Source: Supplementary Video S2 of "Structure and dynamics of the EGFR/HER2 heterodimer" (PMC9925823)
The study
The authors combine cryo-EM of the receptors EGFR and HER2 with live-cell imaging of the endogenous receptors in two human breast cancer cell lines, one with very low HER2 (SUM159) and one with very high HER2 (SK-BR-3). HER2 has no known ligand of its own; EGF is a ligand of EGFR.

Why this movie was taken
It is part of the description of how single receptors move at the plasma membrane. SUM159 cells were genome-edited so that endogenous HER2 carries a HaloTag, and a sparse, random subset was labelled with the dye JFX650. The membrane was filmed by TIRF microscopy. White spots on the left are labelled HER2-Halo; the right side shows the computed tracks of detected spots on a white background (the colour code is not explained, probably to tell tracks apart). Top row: no EGF (-EGF). Bottom row: EGF at 100 ng/mL (+EGF). The printed clock runs from 0 to 4500 ms, about 30 ms per frame. No scale bar is shown.

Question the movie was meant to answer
How do HER2 molecules move at the plasma membrane, and does their movement differ with EGF?

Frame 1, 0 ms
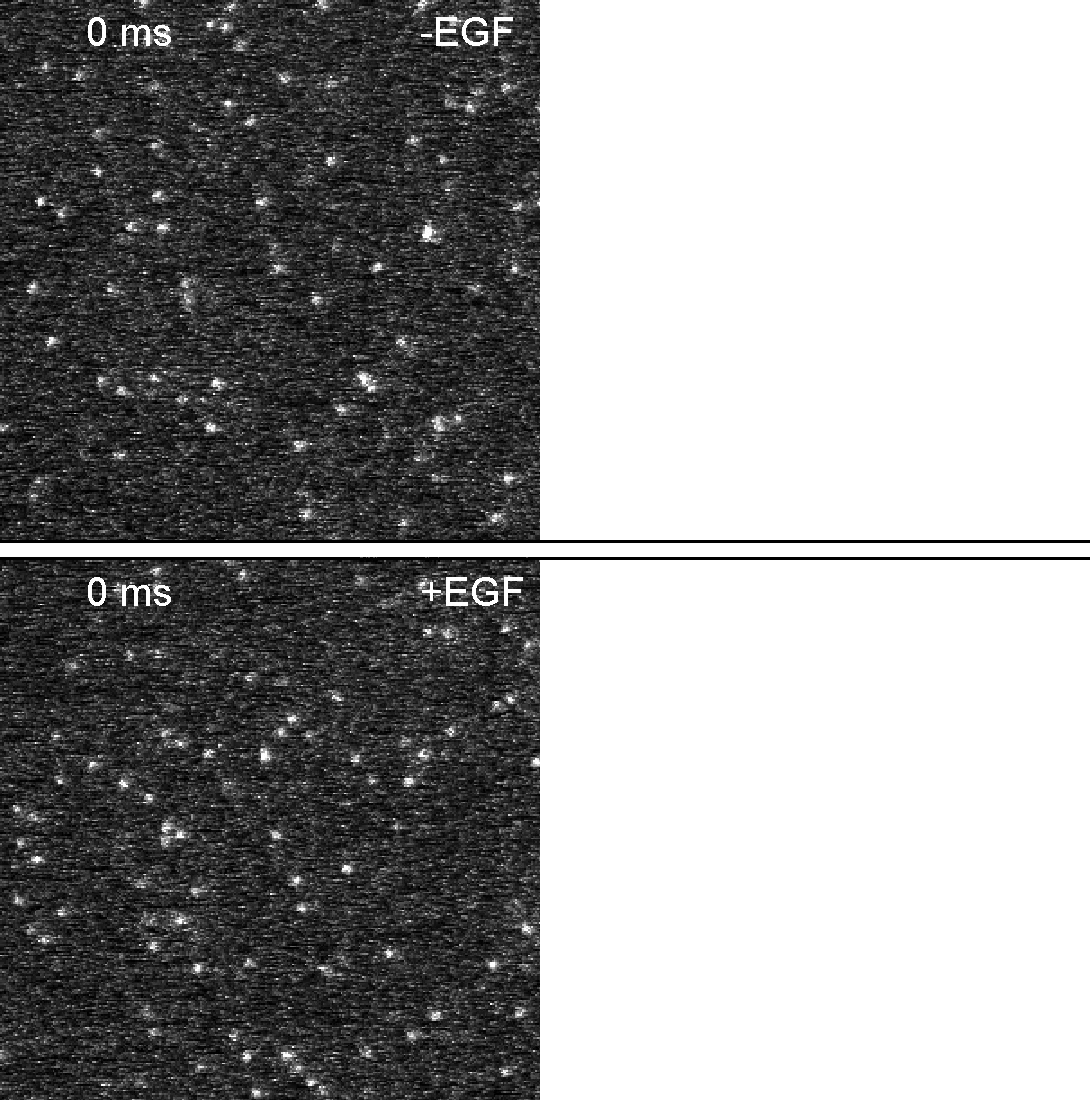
HER2 receptors are scattered singly or in small groups across the plasma membrane of SUM159 cells, with or without EGF. Each distinct spot is probably one labelled HER2-Halo or a few lying closer together than the microscope can resolve. A few brighter or elongated spots could be neighbours or true complexes, but brightness alone cannot separate these. TIRF lights only the membrane against the glass, and labelling is sparse, so unlabelled HER2 and all EGFR go unseen.

HER2 crosses the membrane once, with a kinase inside the cell. Other work shows that its ectodomain stays in an open, dimer-ready shape without ligand, whereas EGFR opens its dimerization arm when it binds EGF. The two can then pair and activate each other's kinases. HER2 should drift laterally in the fluid lipid bilayer, slowed or confined by partners, the cortical actin meshwork or clathrin-coated pits. The experiment asks whether EGF, acting through EGFR, changes that motion.

At 0 ms, labelled HER2 is similarly sparse and dispersed in both conditions, with no obvious EGF-dependent clustering. This is the start of recording, not necessarily of EGF exposure, so binding may already have occurred. One frame cannot show mobility, and no tracks are drawn yet.

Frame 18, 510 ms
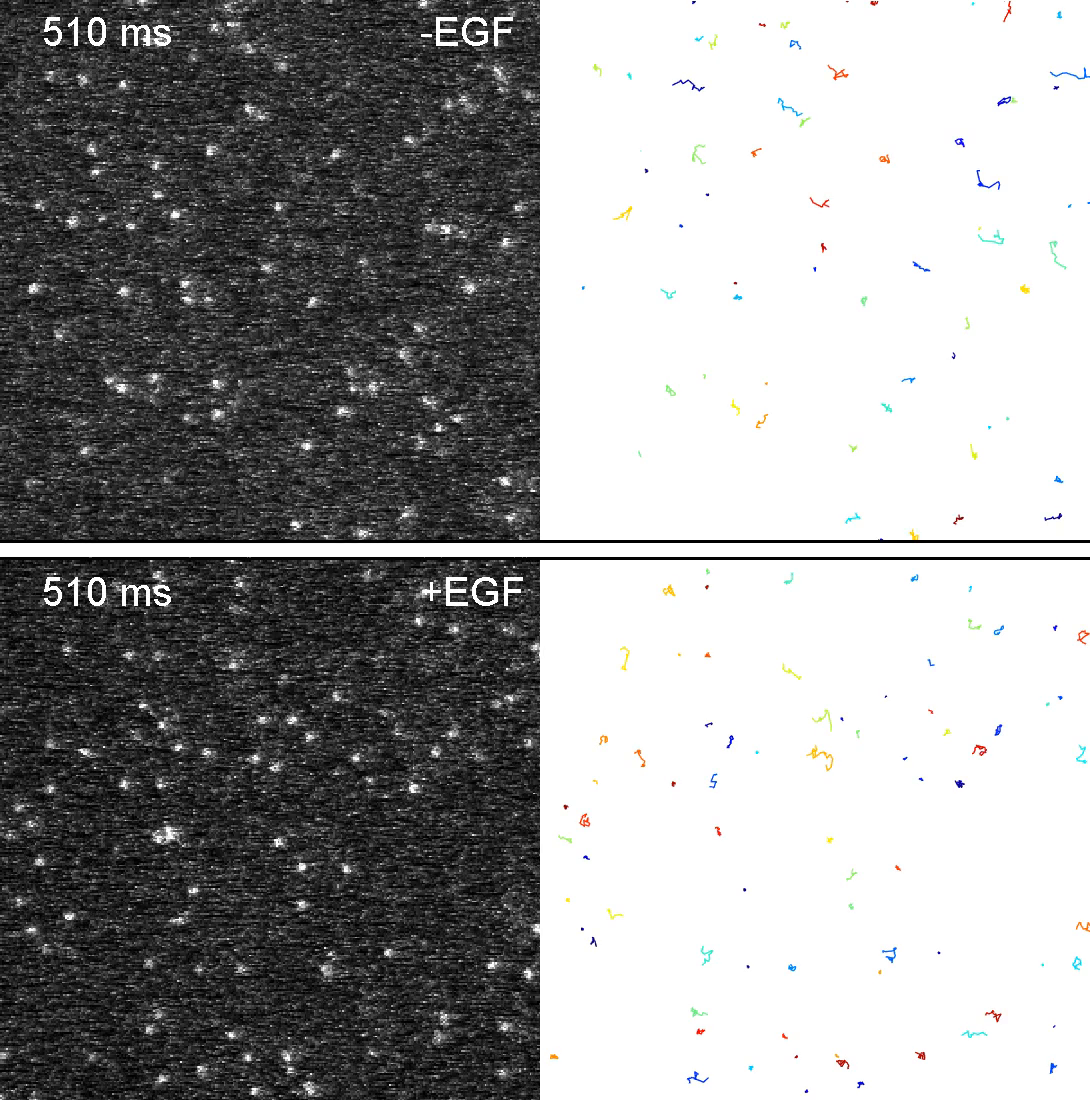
HER2 diffuses laterally in the membrane both with and without EGF, and mobility varies widely between receptors. Within half a second, some have taken winding, undirected paths spanning a few spot widths, as expected for thermal diffusion in a bilayer. Others retrace a small patch, leaving compact knots in both conditions that keep tightening rather than spreading. Those receptors are probably held up by cortical actin, a coated pit or binding partners, which are not labelled here. Very short tracks say little, because a spot may have been detected late or lost to blinking, bleaching or the tracking.

Without EGF, one of the brightest spots resolves into two by 90 ms, and the two stay close together. It therefore contained at least two labelled receptors, but chance overlap explains this as well as a loose complex does.

The most extended paths appear without EGF, and more of the tracks with EGF look compact. This hints at slower HER2, perhaps through pairing with EGF-bound EGFR, but this short sample cannot establish it.

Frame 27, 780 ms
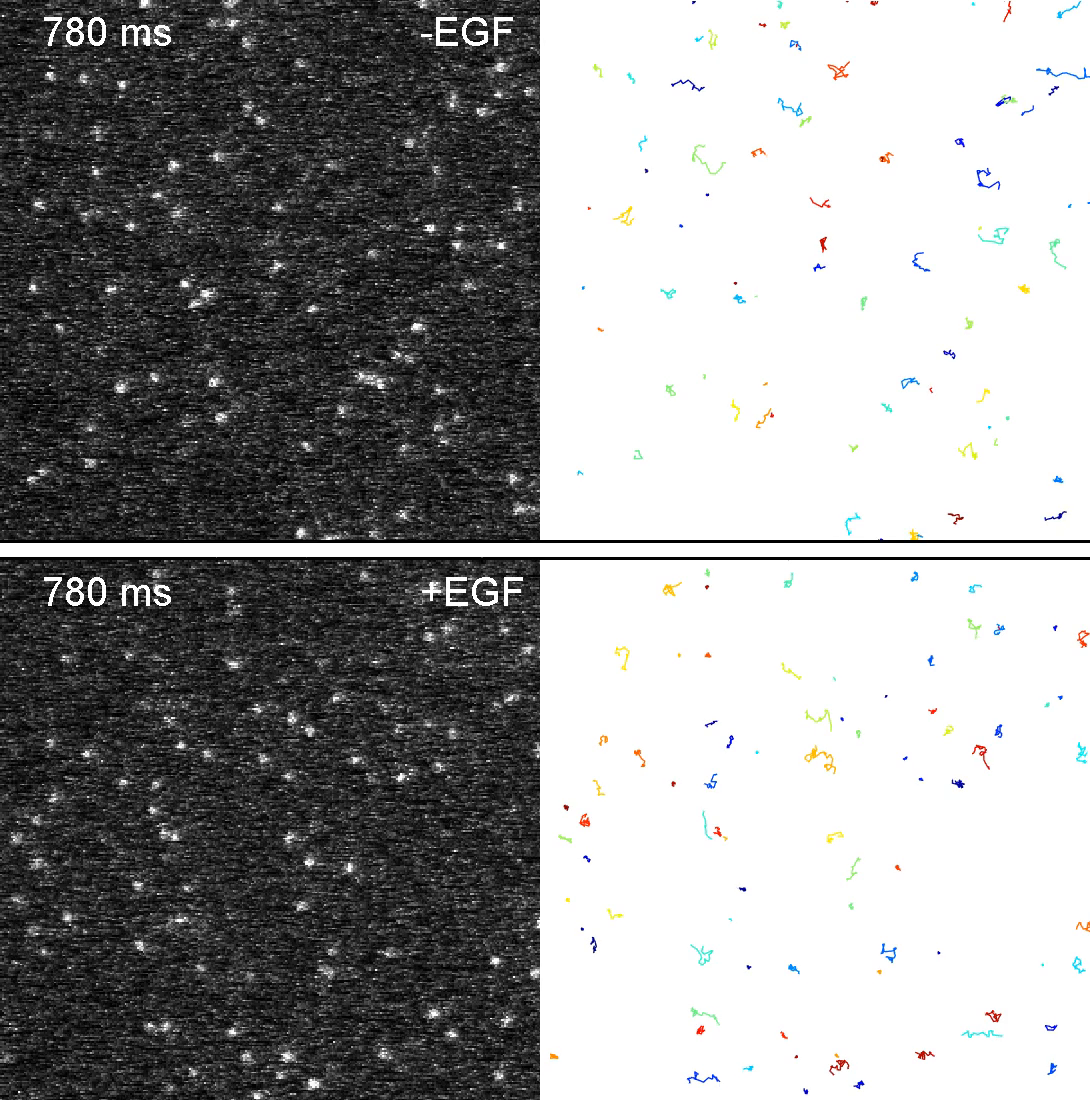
HER2 keeps diffusing in both conditions, and the receptors still differ widely in mobility. Without EGF, one receptor has swung through a broad arc while others have doubled back over ground already covered, the reversals expected of thermal motion rather than directed transport. Several compact knots have barely widened, which fits slow or locally held receptors. Many paths have simply stopped growing; finished tracks stay drawn, so a short one may mark a lost spot rather than an immobile receptor.

With EGF, a newly tracked receptor has already covered a fairly long, nearly straight path, and a few others have left their earlier patches. EGF therefore does not immobilize all HER2. The hint of slower movement remains for the population, though: nearly stationary receptors make up about 44% of the tracked HER2 with EGF and 26% without, and the mean squared displacement is about 0.7 times as large. One field per condition leaves this tentative.

The brightest group with EGF has dimmed into weaker neighbouring spots, through separation or dye loss. Without EGF, several spots have crowded together. Such proximity could be a passing encounter or shared confinement, and does not demonstrate dimerization.

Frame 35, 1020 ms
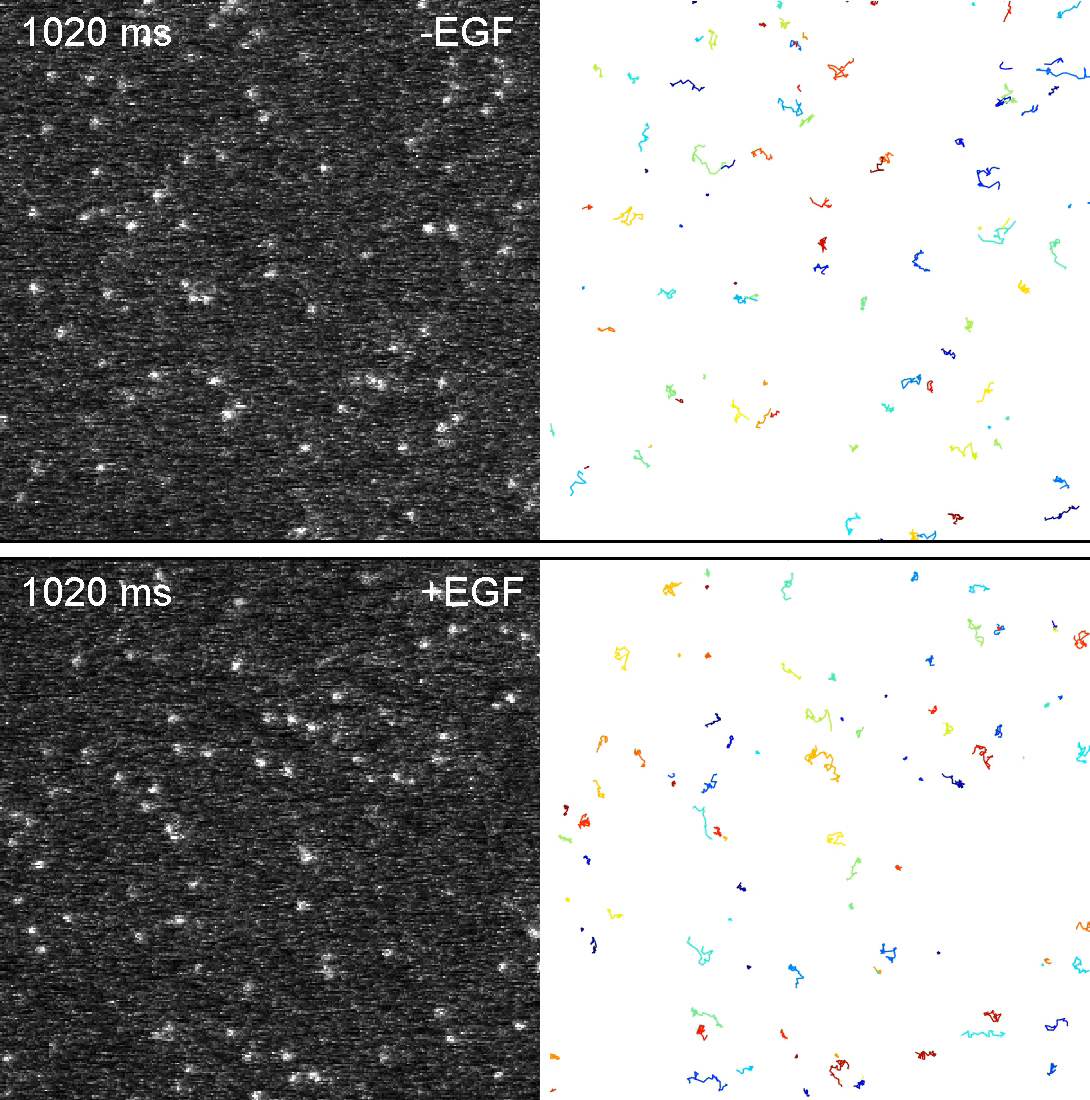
Some HER2 receptors appear to pass from local to freer movement, so a compact knot need not mark a permanently trapped receptor. With EGF, one receptor that had worked over a tight patch has moved out to one side, and another has lengthened its already broad, looping path. Others remain in small knots. Without EGF, a receptor that had barely been tracked has wound across several spot widths, while some neighbours stay local. Leaving a patch could mean slipping past an actin barrier or releasing a partner, but wandering by chance would look similar.

Without EGF, a small group of two or three HER2 spots stays together throughout this quarter second, although its members change spacing and at times blur into one another. This fits a shared membrane compartment or loose association better than a rigid complex, though chance crowding remains possible.

Both conditions contain mobile and local receptors, but in different proportions so far: nearly stationary HER2 makes up about 37% of the tracked receptors with EGF and 25% without. That is what pairing of a minority with EGF-bound EGFR would produce, although two cells may also simply differ.

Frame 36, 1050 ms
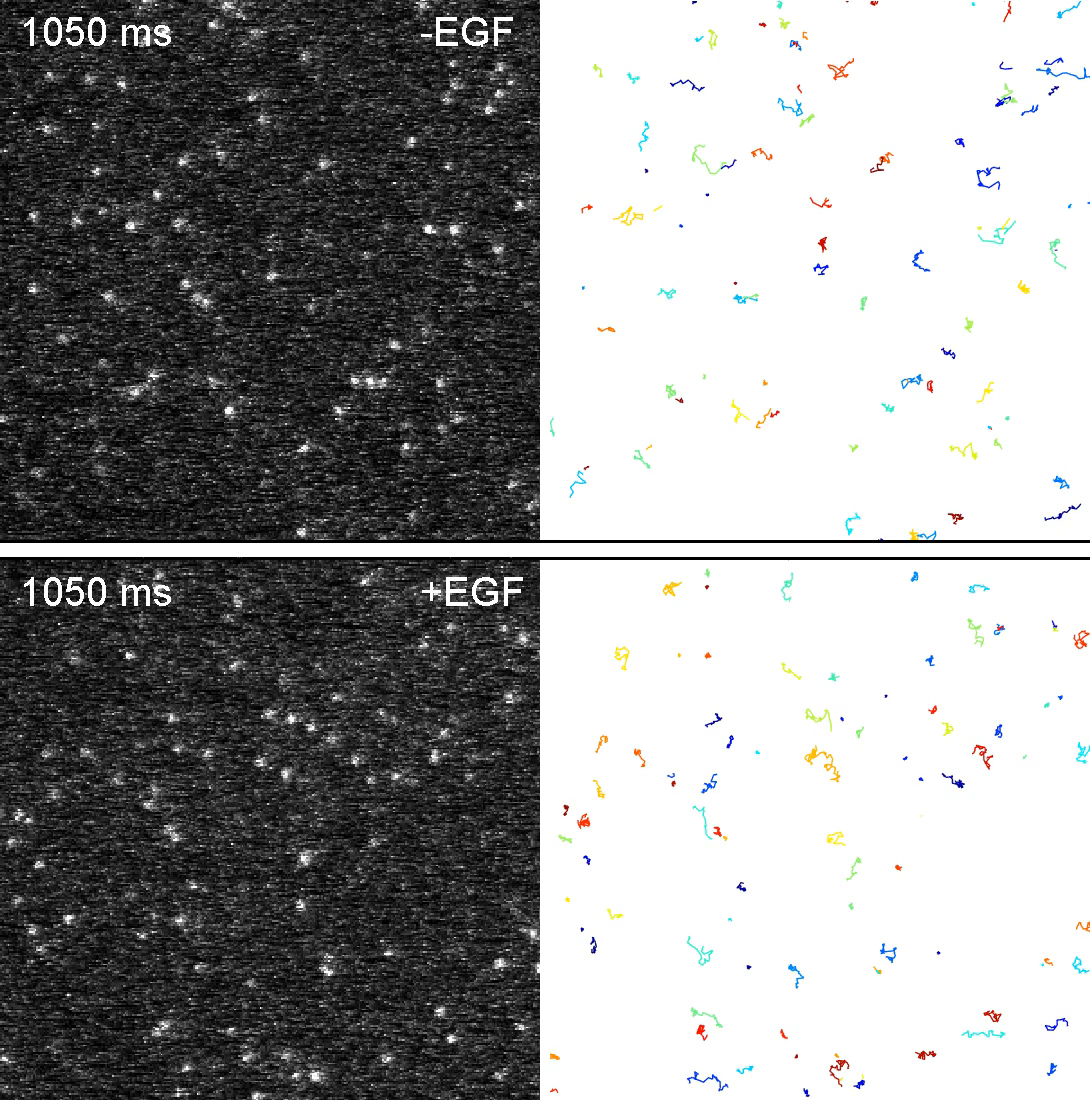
HER2 takes only one more diffusive step in these 30 ms, so most receptors in both conditions stay within about a spot width of where they were, and the tracks barely lengthen. In other work, receptors of this family typically diffuse at roughly 0.1 µm²/s, which predicts a step of about 0.1 µm, less than the width of a blurred spot. A single step therefore cannot separate free from confined receptors.

Without EGF, one blurred cluster now resolves into three HER2 spots in a row, so it probably holds at least three labelled receptors. Their spacing seems to shift within one frame, which favours loosely neighbouring receptors over a tight complex, though noise also affects the shape. Two bright receptors nearby keep almost the same separation, but 30 ms is too short to imply that they are linked.

Another spot without EGF fades from view, probably through blinking or bleaching, although departure from the TIRF layer is possible. No EGF effect emerges.

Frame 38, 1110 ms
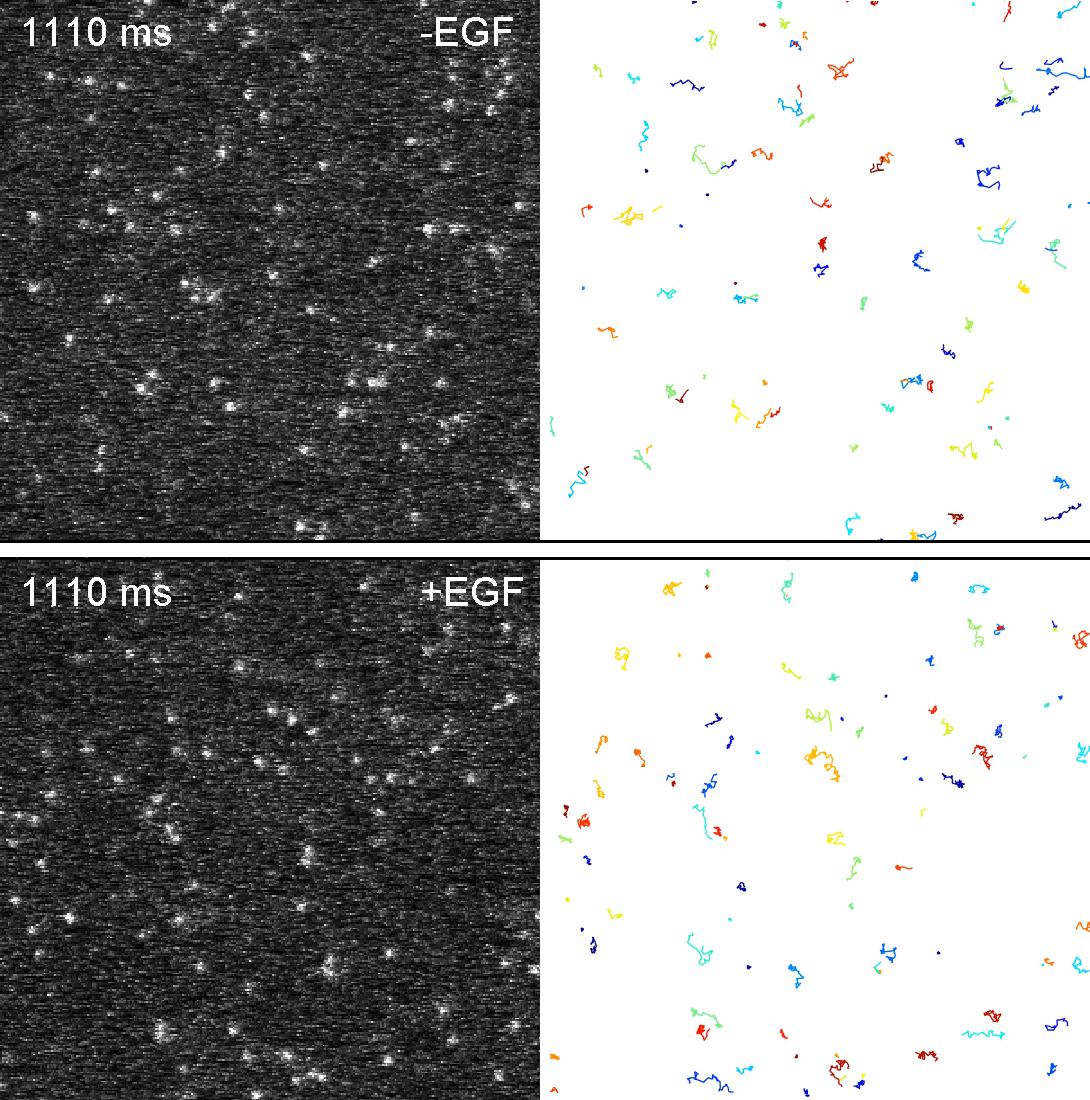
HER2 takes two more short diffusive steps, and closely spaced receptors show that they move partly independently. Without EGF, the row of three spots rearranges: one HER2 drifts slightly outward while the other two close into a blurred pair. In another cluster nearby, a receptor moves off to the side so that three spots can now be told apart. This supports loose neighbours over a rigid complex, though it does not rule out that the remaining pair is bound.

The two bright neighbouring receptors without EGF keep their spacing, but one dims and broadens by 1110 ms, probably through blinking, dye loss or motion during the exposure.

With EGF, two recently tracked receptors extend their short paths by about a spot width, while most knots barely change. One recently tracked receptor without EGF does much the same, so these steps still show no EGF effect on mobility.

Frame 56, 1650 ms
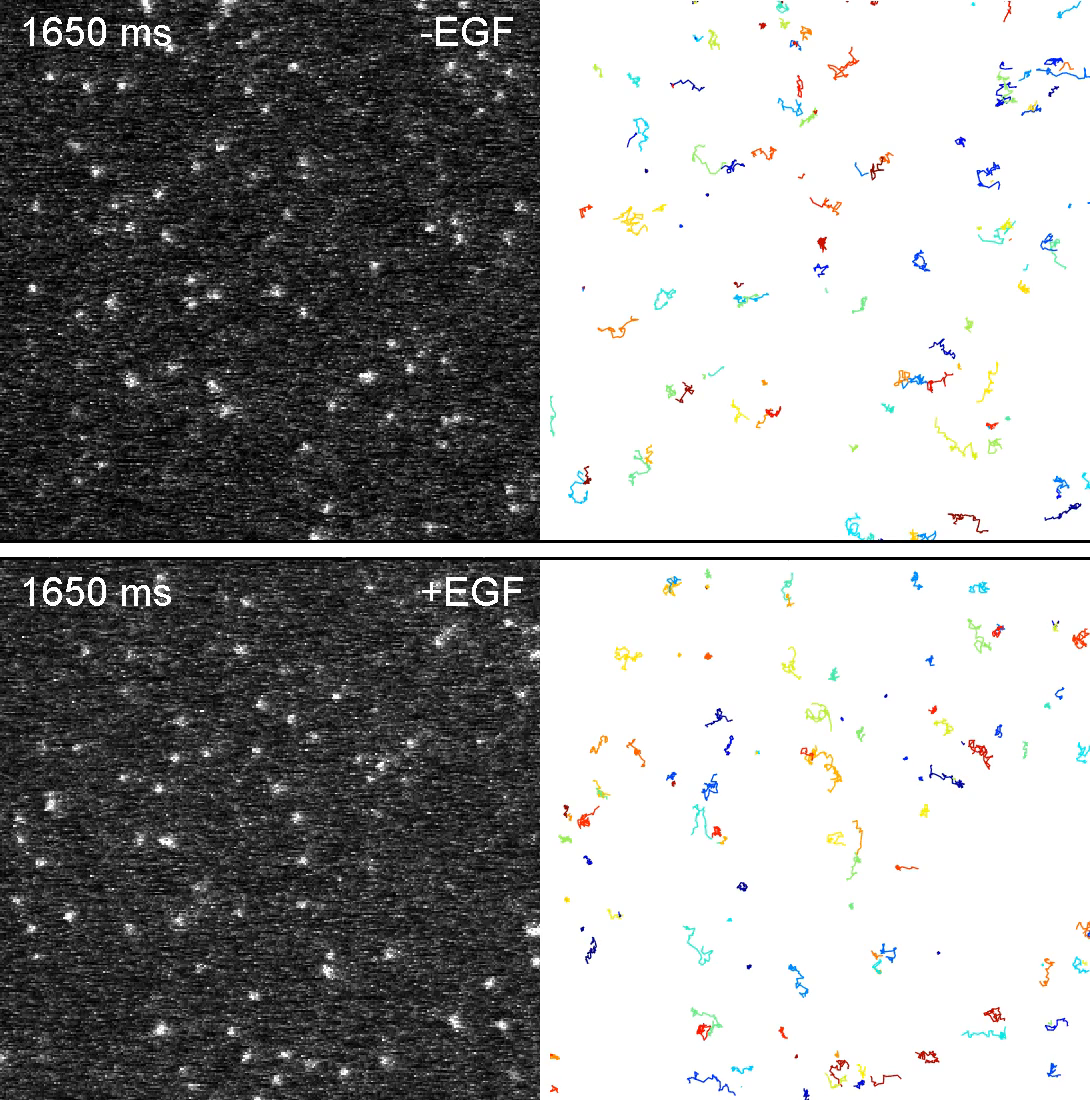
HER2 diffuses far enough over this half second for neighbours to meet, both with and without EGF. Without EGF, the row of three opens into separate spots, then two of its receptors probably close into one bright spot by about 1590 ms, still present at 1650 ms, although identities are uncertain once spots blur. With EGF, two receptors about three spot widths apart approach and share one elongated spot from about 1620 ms. Both contacts are too young to interpret, because independently wandering receptors at this density would overlap often.

The bright pair without EGF does not part. One receptor stays almost fixed, while its neighbour, still about three to four spot widths away, dims and appears from about 1410 ms as two weaker spots. That neighbour was probably two labelled HER2 molecules, unless another dim one arrived. Another trio stays grouped while its spacing shifts, which fits a shared membrane compartment or weak, renewing contacts better than a rigid complex.

Several receptors without EGF move beyond the small patches they had occupied, while at least one compact knot barely widens. With EGF, newly tracked receptors also draw extended paths, yet more receptors stay nearly still, so mean squared displacement is about 0.7 times that without EGF, with overlapping uncertainty.

